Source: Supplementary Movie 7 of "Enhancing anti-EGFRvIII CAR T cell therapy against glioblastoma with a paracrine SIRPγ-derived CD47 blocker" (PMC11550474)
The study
The authors make human CAR T cells against EGFRvIII, a tumour-specific form of the EGF receptor, with or without a secreted CD47-binding protein called SGRP. They test them on glioblastoma cells in culture and in mice. CAR T cells against CD19 serve as controls.

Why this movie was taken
It belongs to a set of eight co-culture films pairing two target lines with four CAR T cell types. Here the target is U251, a human glioblastoma line sorted for cells lacking EGFRvIII, grown as an adherent layer for 24 h before T cells were added. The T cells carry the anti-EGFRvIII CAR without SGRP. Green is EGFP restricted to tumour cell nuclei, used as a viability reporter; red is mCherry in the CAR T cells; grey is brightfield. Single panel, Incucyte imaging, 10X objective, one image every 4 h over 72 h of co-culture. The effector-to-target ratio of this film is not stated (1:1 in the related figure). No clock or scale bar is visible.

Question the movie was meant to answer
What happens over time to tumour cells lacking the CAR's target, and to the T cells, when they are cultured together?

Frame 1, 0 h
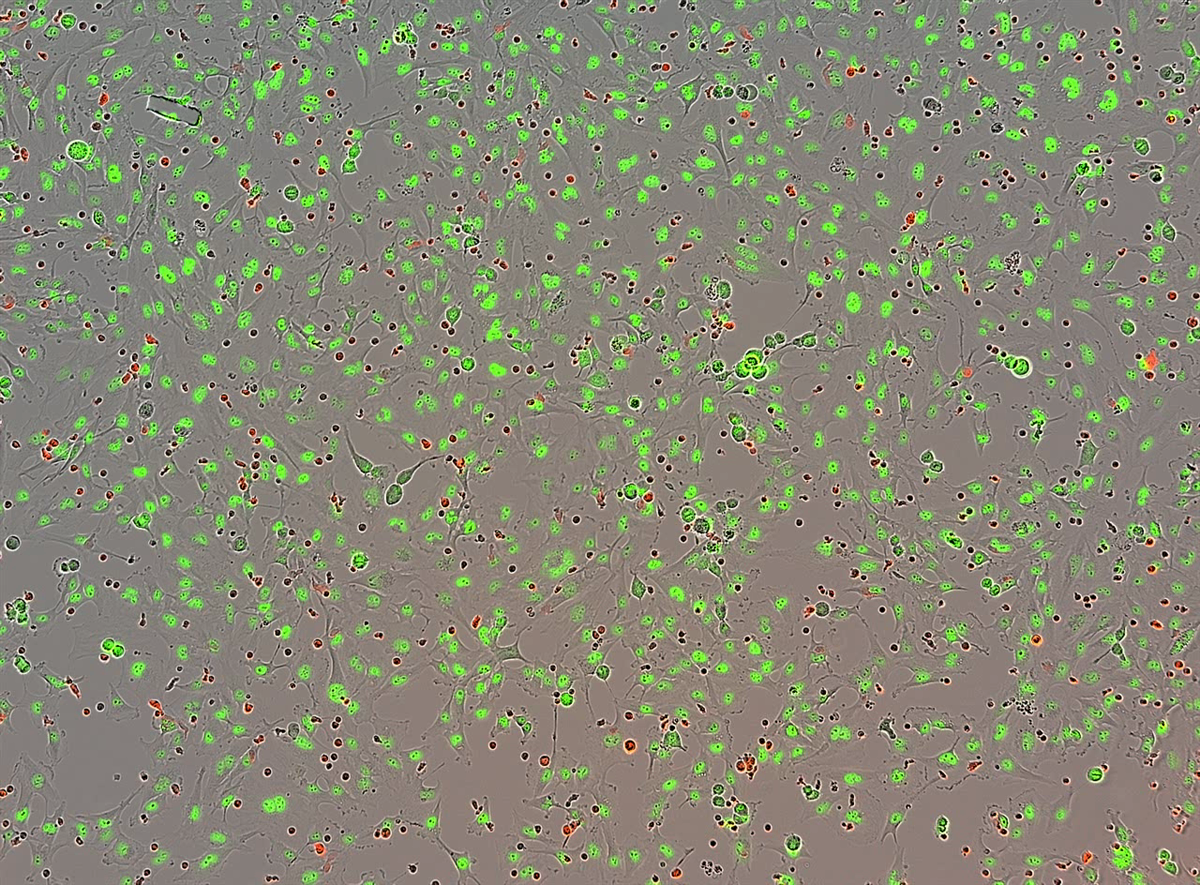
U251 glioblastoma cells form an adherent, not quite confluent layer here, and human CAR T cells have just settled onto it. The CAR is a synthetic receptor that joins an antibody-type binding domain to T-cell signalling domains. When it binds EGFRvIII, the T cell normally forms a synapse, releases perforin, granzymes and cytokines, then enlarges, clusters and divides. These U251 cells were sorted to lack EGFRvIII, so the CAR should have nothing to bind, and these T cells should secrete no SGRP to block CD47. The film therefore tests how much killing or T-cell activation occurs without antigen. One caution: the study's anti-CD19 control film (Supplementary Movie 5) is this same recording, so the film alone cannot say which CAR these T cells carry; probably neither CAR finds its antigen here.

At the start, the tumour layer looks largely viable: most cells are flat and spread, with EGFP-filled nuclei in which nucleoli show as darker spots. Scattered rounded cells, some paired, are probably dividing or loosely attached. A few granular, shrunken bodies look like cells already dying, too early to blame on the T cells. Some tumour cells are already giants, including one below the centre whose EGFP forms a broad ring around a granular middle. The T cells are small, mostly round and dispersed singly or in twos and threes, with uneven mCherry. Some touch tumour cells, but contact at this density need not mean recognition, and no large activation clusters have formed.

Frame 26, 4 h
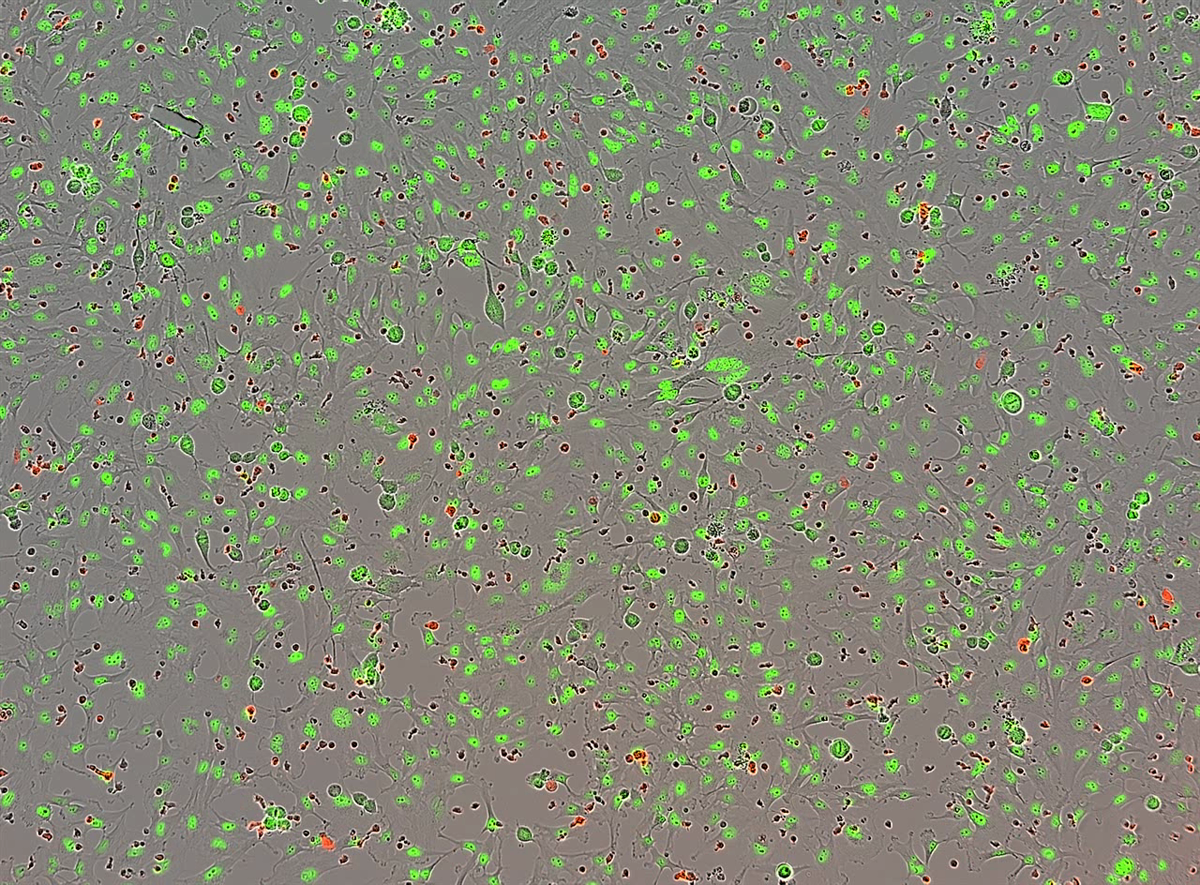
The U251 layer is holding and spreading, with no sign of an early wave of CAR-driven killing. Near the centre, tumour cells have spread into what was an open patch, and the tight group of rounded cells beside it has largely given way to flattened cells with bright nuclei, one set crowded enough to suggest a multinucleate cell. Rounded EGFP-positive cells still dot the layer, now mostly in other places, as expected if cells round up for mitosis and then respread; at 4 h intervals individual divisions cannot be followed. Granular, dying bodies remain scattered rather than gathering around T cells.

The T cells are active but not obviously activated. More are now elongated or irregular, and their positions have reshuffled, consistent with crawling over the tumour cells. They form only small, loose groups. This fits antigen-independent scanning: adhesion molecules probably allow brief contacts, but without EGFRvIII the CAR should not sustain a killing synapse. Four hours is too early to exclude slower, off-target killing.

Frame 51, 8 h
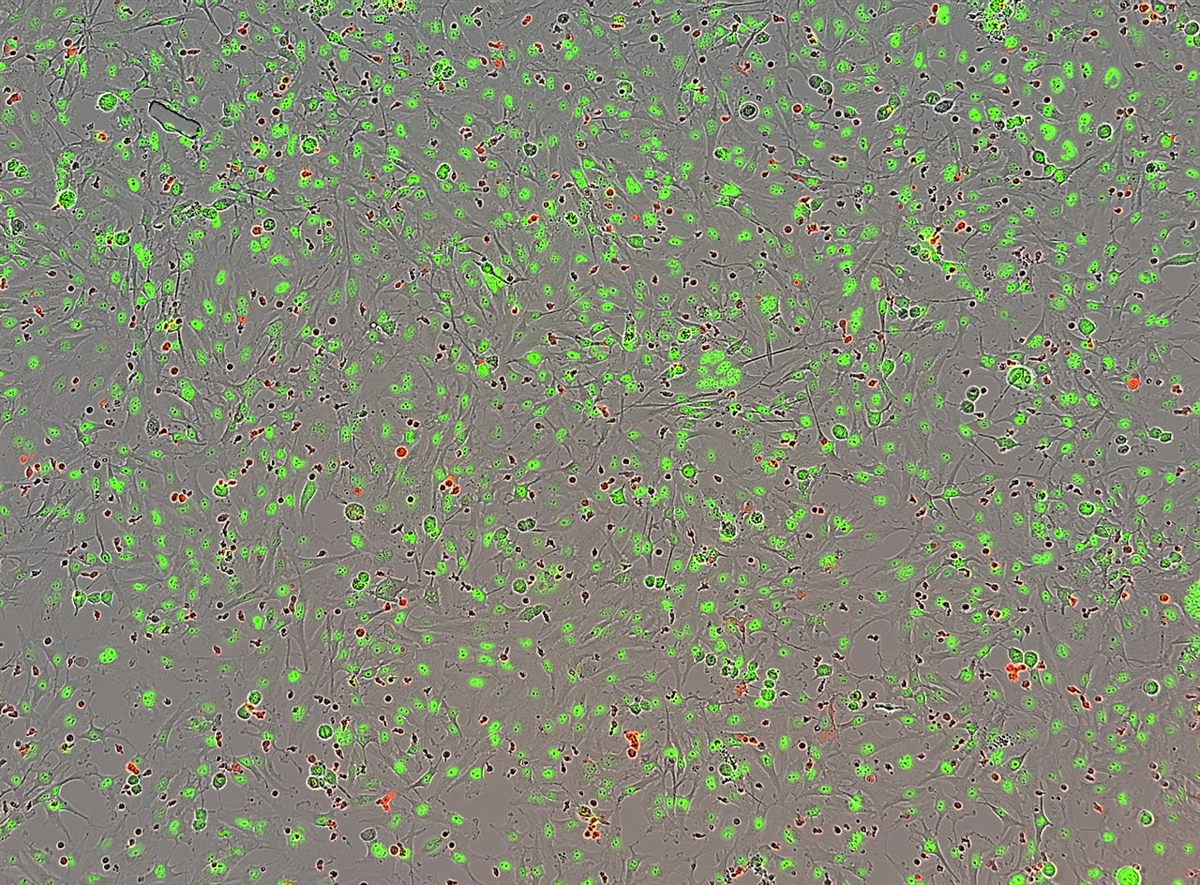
The U251 cells keep growing and stretching out, and most remain EGFP-positive, so these T cells still cause no visible wave of killing. Many tumour cells are now longer, with thin straight processes reaching over neighbours, probably reflecting continued spreading and migration. The crowded nuclei near the centre have opened into a broad cluster of ten or so, strengthening the case for a multinucleate giant cell.

Division appears to continue. Some round cells are gone and new rounded pairs resemble recent daughters. One very large round cell with a dark bar at 4 h, probably a chromosome plate excluding EGFP, is still round at 8 h but now holds several bright compartments. Abnormal mitotic exit, with separate nuclei reforming, could explain this; a cell-in-cell structure is another possibility.

T cells have moved again yet remain small and mostly dispersed. One T-cell group still sits among EGFP-positive tumour cells where a similar group sat at 4 h, so even apparently lasting contact has not produced obvious local death, as expected without EGFRvIII.

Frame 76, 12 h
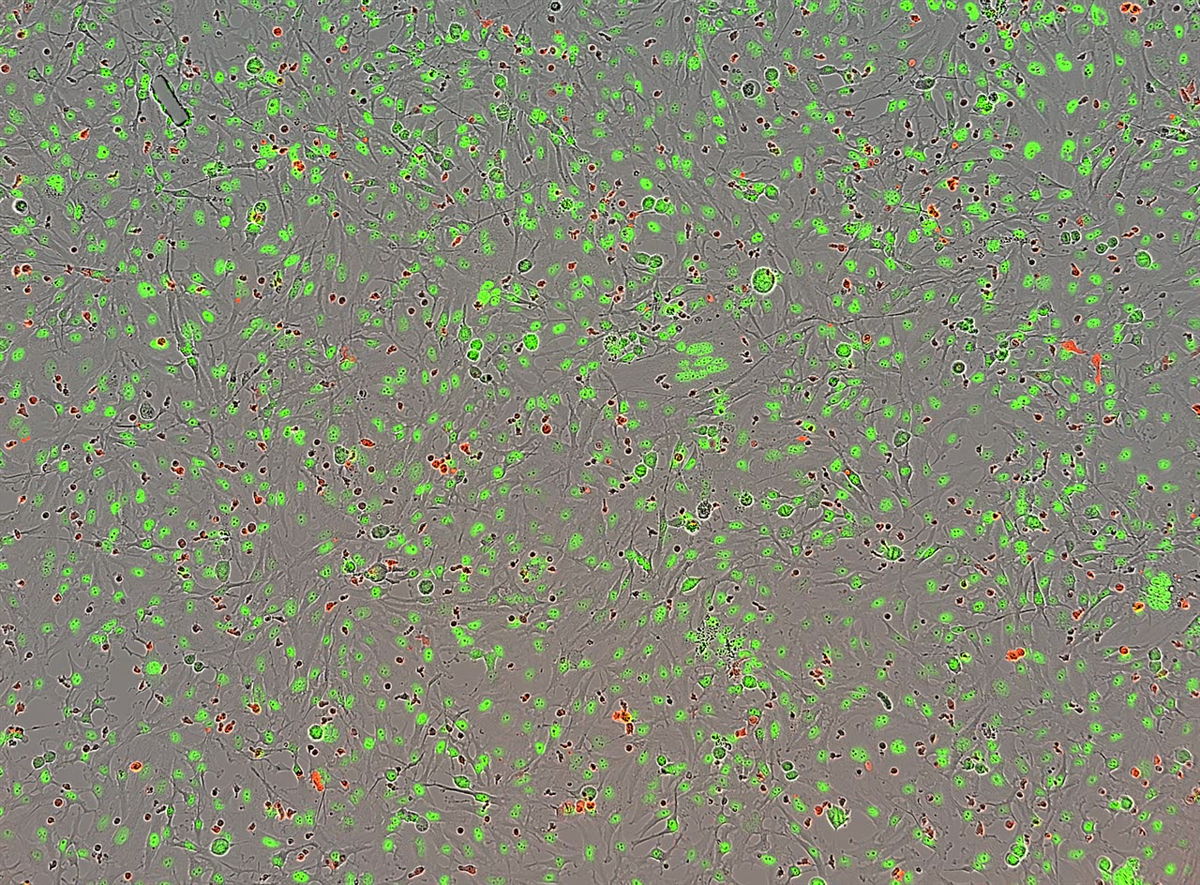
The U251 layer is still filling in 12 h after the T cells arrived: EGFP-positive nuclei are about a third more numerous than at 0 h and open patches have almost gone, so antigen loss continues to protect the layer as a whole. The central giant cell persists: its nuclei now lie in rows within one broad, smooth cytoplasm, which favours a shared cell body over crowded neighbours. To its right, a flat cell whose clustered nuclei filled a broad patch at 8 h has rounded into one large EGFP-filled sphere, as expected if its nuclei entered mitosis together and lost their envelopes. The earlier very large round cell with several compartments, farther right, can no longer be picked out, so whether it respread, divided or died is unresolved.

One tumour cell, or a small group, below the centre has broken into speckled EGFP-positive fragments, probably apoptosis. T cells lie nearby, but a failed mitosis or a dying multinucleate cell could explain an isolated loss equally well. Farther left, about five T cells ring the giant with the granular middle, which stays flat and EGFP-positive.

Most T cells stay small and scattered, with no growing clusters. A few strongly mCherry-positive bodies near the right side are now large and spread. They could be flattened T cells or tumour cells that acquired mCherry, and do not by themselves show activation.

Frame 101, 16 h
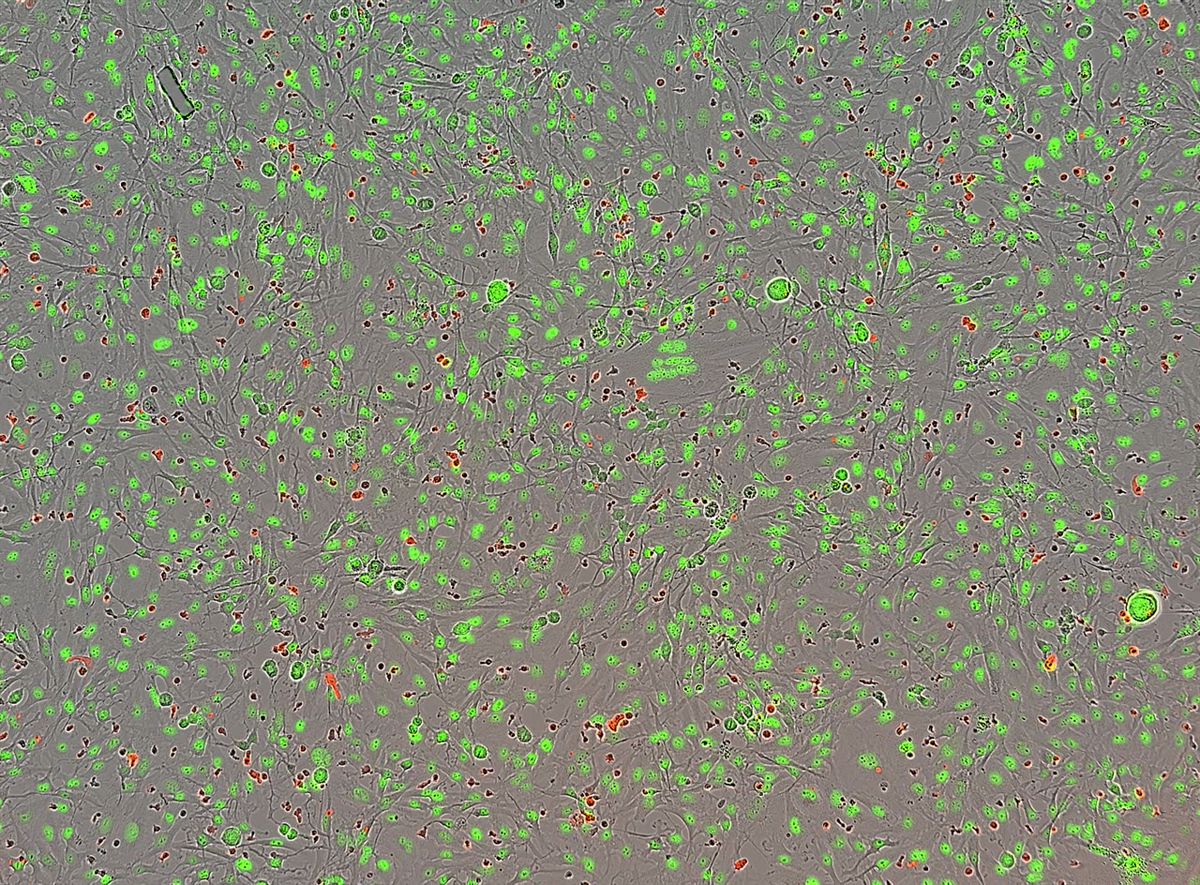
The U251 layer remains dense and largely EGFP-positive at 16 h, so the T cells still cause no general loss. The clearest change is in the multinucleate cells. Near the right edge, a flat cluster of many nuclei has given way to one very large round cell filled with EGFP, and a tight set of bright nuclei left of centre has done much the same. The giant right of centre, already round at 12 h, is still round. Entry into mitosis would explain this: nuclei sharing a cytoplasm often divide in step, and envelope breakdown would release nuclear EGFP into the rounded cell. Four hours is long for an ordinary mitosis, however, so the right-of-centre giant is delayed or struggling. Rounding before detachment or death is also possible. The central giant cell stays flat with its nuclei in rows.

The EGFP-positive fragments below the centre have largely dispersed, and the loss has not obviously spread to neighbours, arguing against a growing killing focus. T cells have reshuffled but remain small and in loose groups; two touch the giant near the right edge, which carries some mCherry signal itself. The spread mCherry-positive bodies have left their earlier sites and others appear elsewhere, which fits motile T cells better than mCherry-acquiring tumour cells.

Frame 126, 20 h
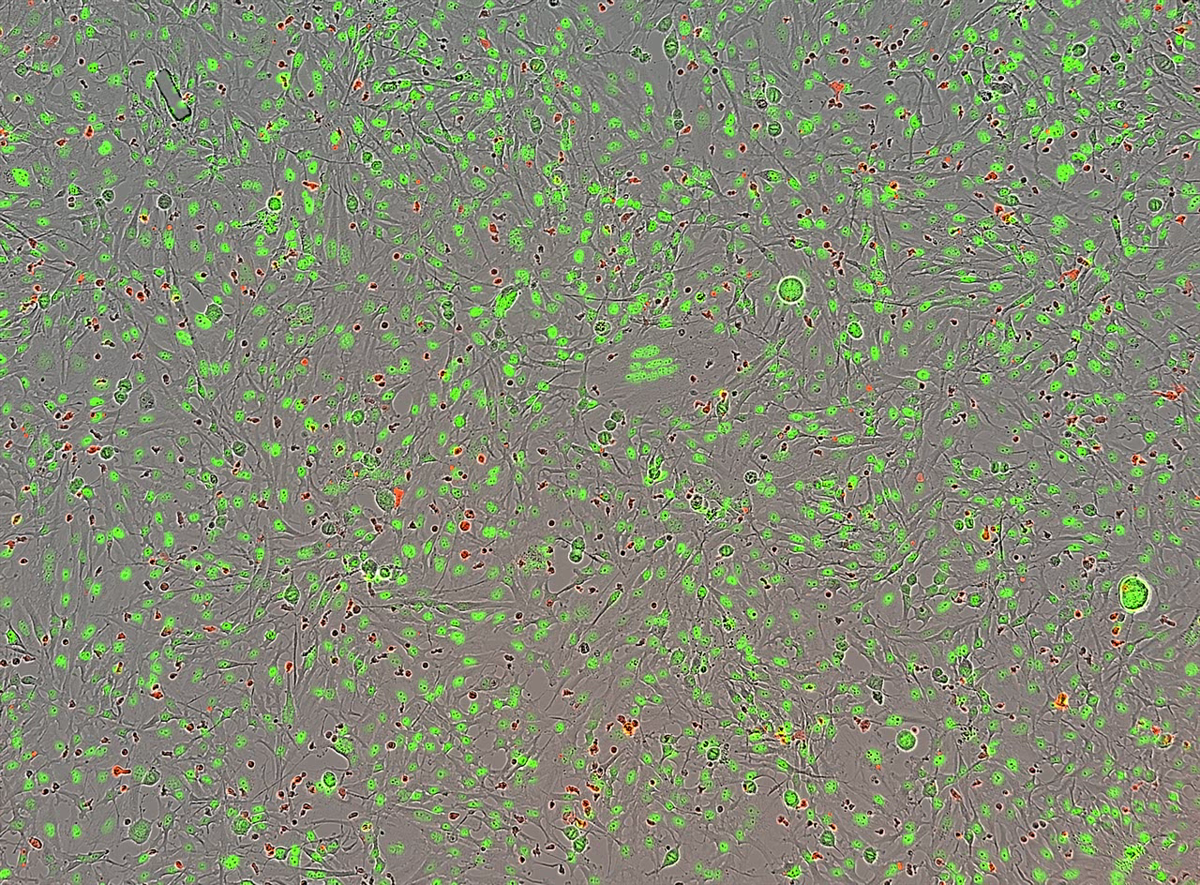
The U251 cells are still dividing among the T cells, so lack of antigen continues to spare the layer. Near the centre and to its right, several rounded tumour cells have a dark bar across EGFP-filled cytoplasm, as expected of a metaphase plate, and close round pairs look like new daughters. Neighbouring cells have stretched into more parallel streams, probably because crowding makes elongated cells align.

The giant rounded cells have diverged. The one left of centre has left its rounded state within 4 h and lies as an elongated, partly flattened body with bright nuclear masses, so it seems to be respreading without splitting cleanly into daughters. The one right of centre has now been round for at least 8 h, and the one near the right edge for at least 4 h. Such long rounding is unlike an ordinary mitosis and favours a division delayed by its checkpoint, or failing attachment. The central giant cell stays flat, its nuclei still intact with visible nucleoli.

Speckled EGFP remnants remain isolated. A few T cells remain against the granular giant below the centre without its EGFP being lost. T cells elsewhere have moved again, but their groups stay small, with no clear expansion.

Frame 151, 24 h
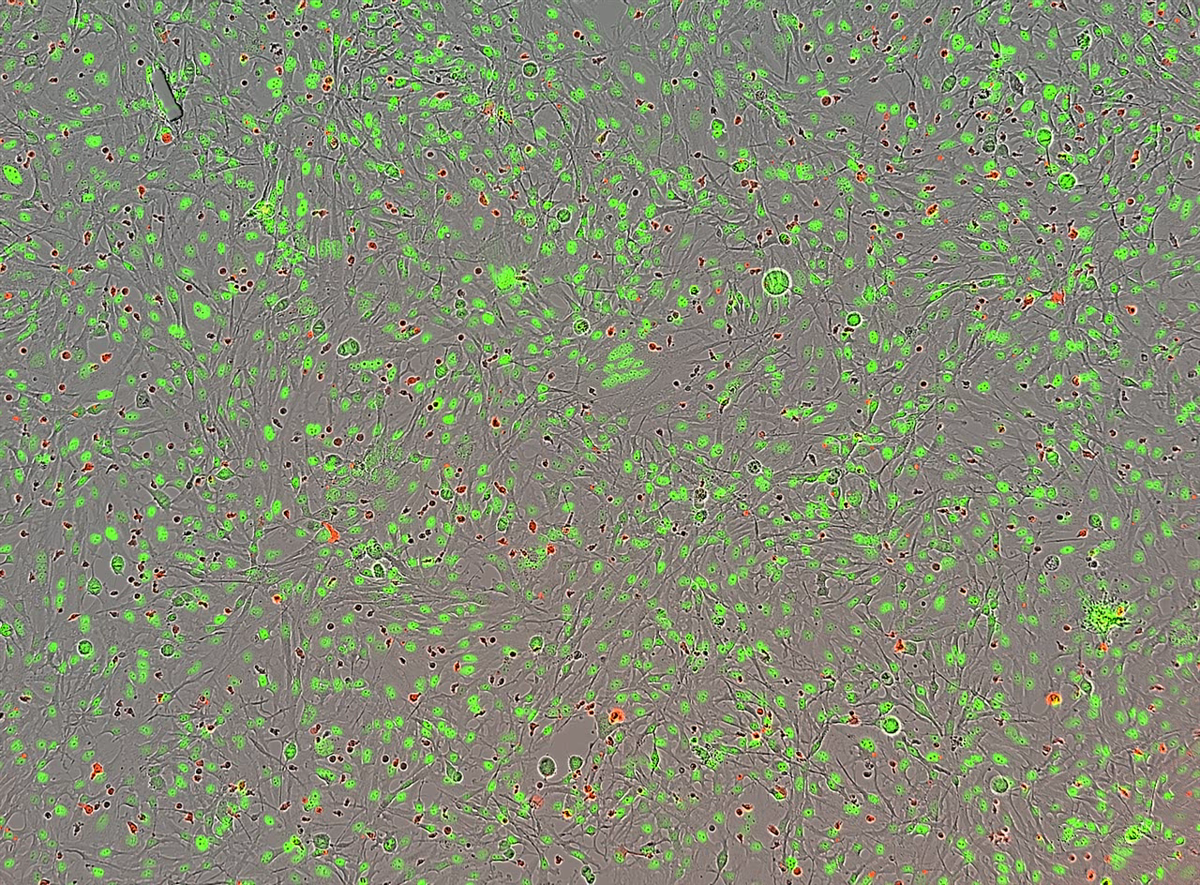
The U251 layer is still growing a day into co-culture: EGFP-positive nuclei now outnumber those at 0 h by about 1.6 to 1, ordinary cells keep rounding up and the streams stay dense, so T-cell contact without EGFRvIII has not become general killing.

The giant rounded cells now suggest difficult mitoses. The one right of centre is still round after at least 12 h, but its EGFP, mottled at 20 h, is now crossed by dark bands. These are probably chromosomes aligned into several plates, which strengthens the mitotic reading; so many chromosomes, and perhaps extra spindle poles, could delay the checkpoint that permits separation. The giant left of centre has flattened further into one clump of bright nuclear signal, as expected if it left mitosis undivided. The one near the right edge has collapsed into a ragged, speckled EGFP patch with fine radiating extensions. It may have died, or be respreading with many micronuclei after failed division. An mCherry-positive body touches it, but its prolonged rounding means T-cell killing need not be the cause.

The central giant cell keeps its rows of intact nuclei. T cells have reshuffled and stay mostly small and dispersed. More of them now show clear mCherry than at 0 h, yet without growing clusters, so brighter reporter alone need not mean activation.

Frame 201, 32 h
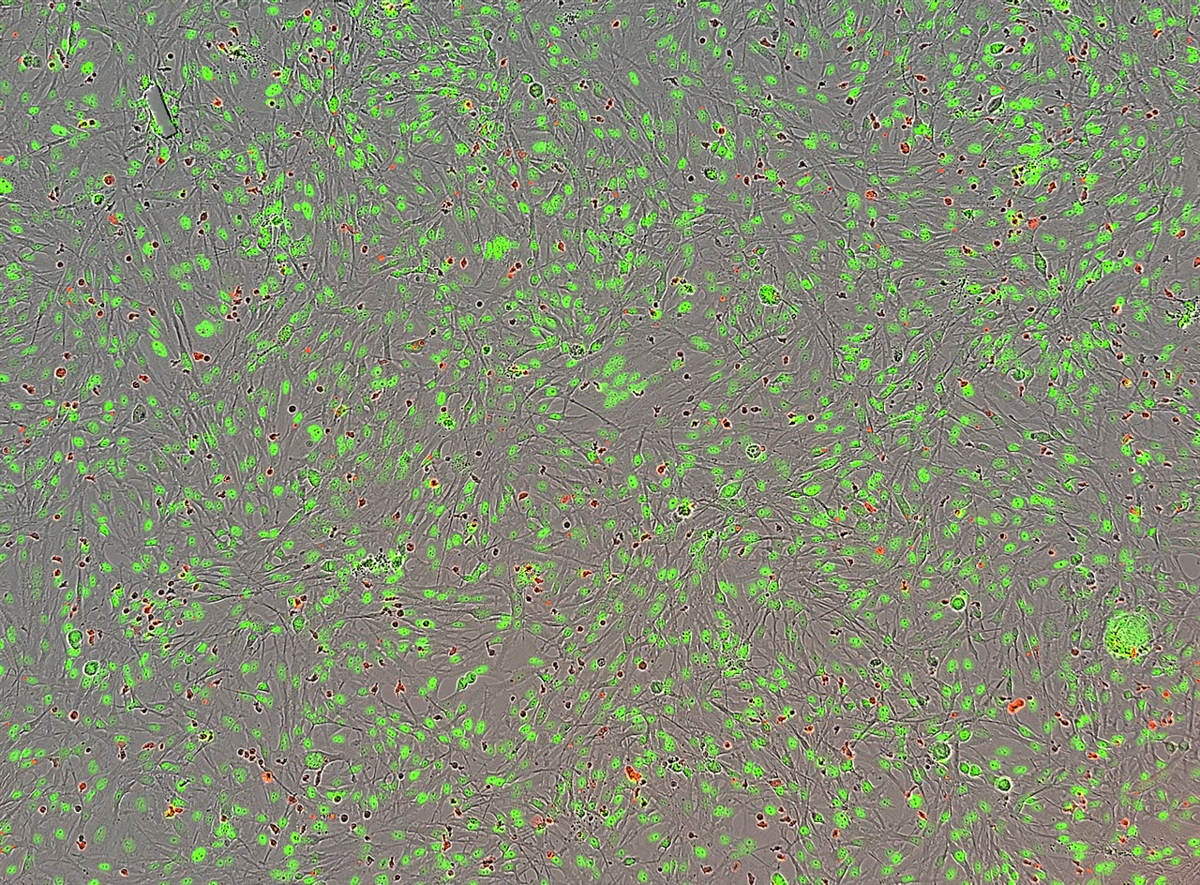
The U251 layer has closed further by 32 h without general loss of EGFP: the gap below the centre is filled and the elongated cells form tighter streams. Fewer cells are rounded than at 24 h. The number of EGFP-positive nuclei is still rising, but only slightly since 24 h, which supports crowding or spent medium starting to slow division.

Three giant cells seem to have left mitosis without dividing. The ragged one near the right edge had become a broad disc packed with small EGFP-positive bodies by 28 h and keeps that form at 32 h. This favours respreading with many micronuclei, each probably formed around stray chromosomes, over the death I considered. The one right of centre, round for at least 12 h, was smaller and oval at 28 h, then lost its rounded edge, leaving a lumpy nuclear cluster. The one left of centre holds a compact clump of lobed nuclei in one place. Mitotic slippage or failed cytokinesis is likely. The central giant remains intact.

T cells gather loosely at lower left, and several have been pressed around the flat granular giant below the centre since 28 h. Most others stay small and scattered, with no clear expansion or spreading zone of tumour loss.

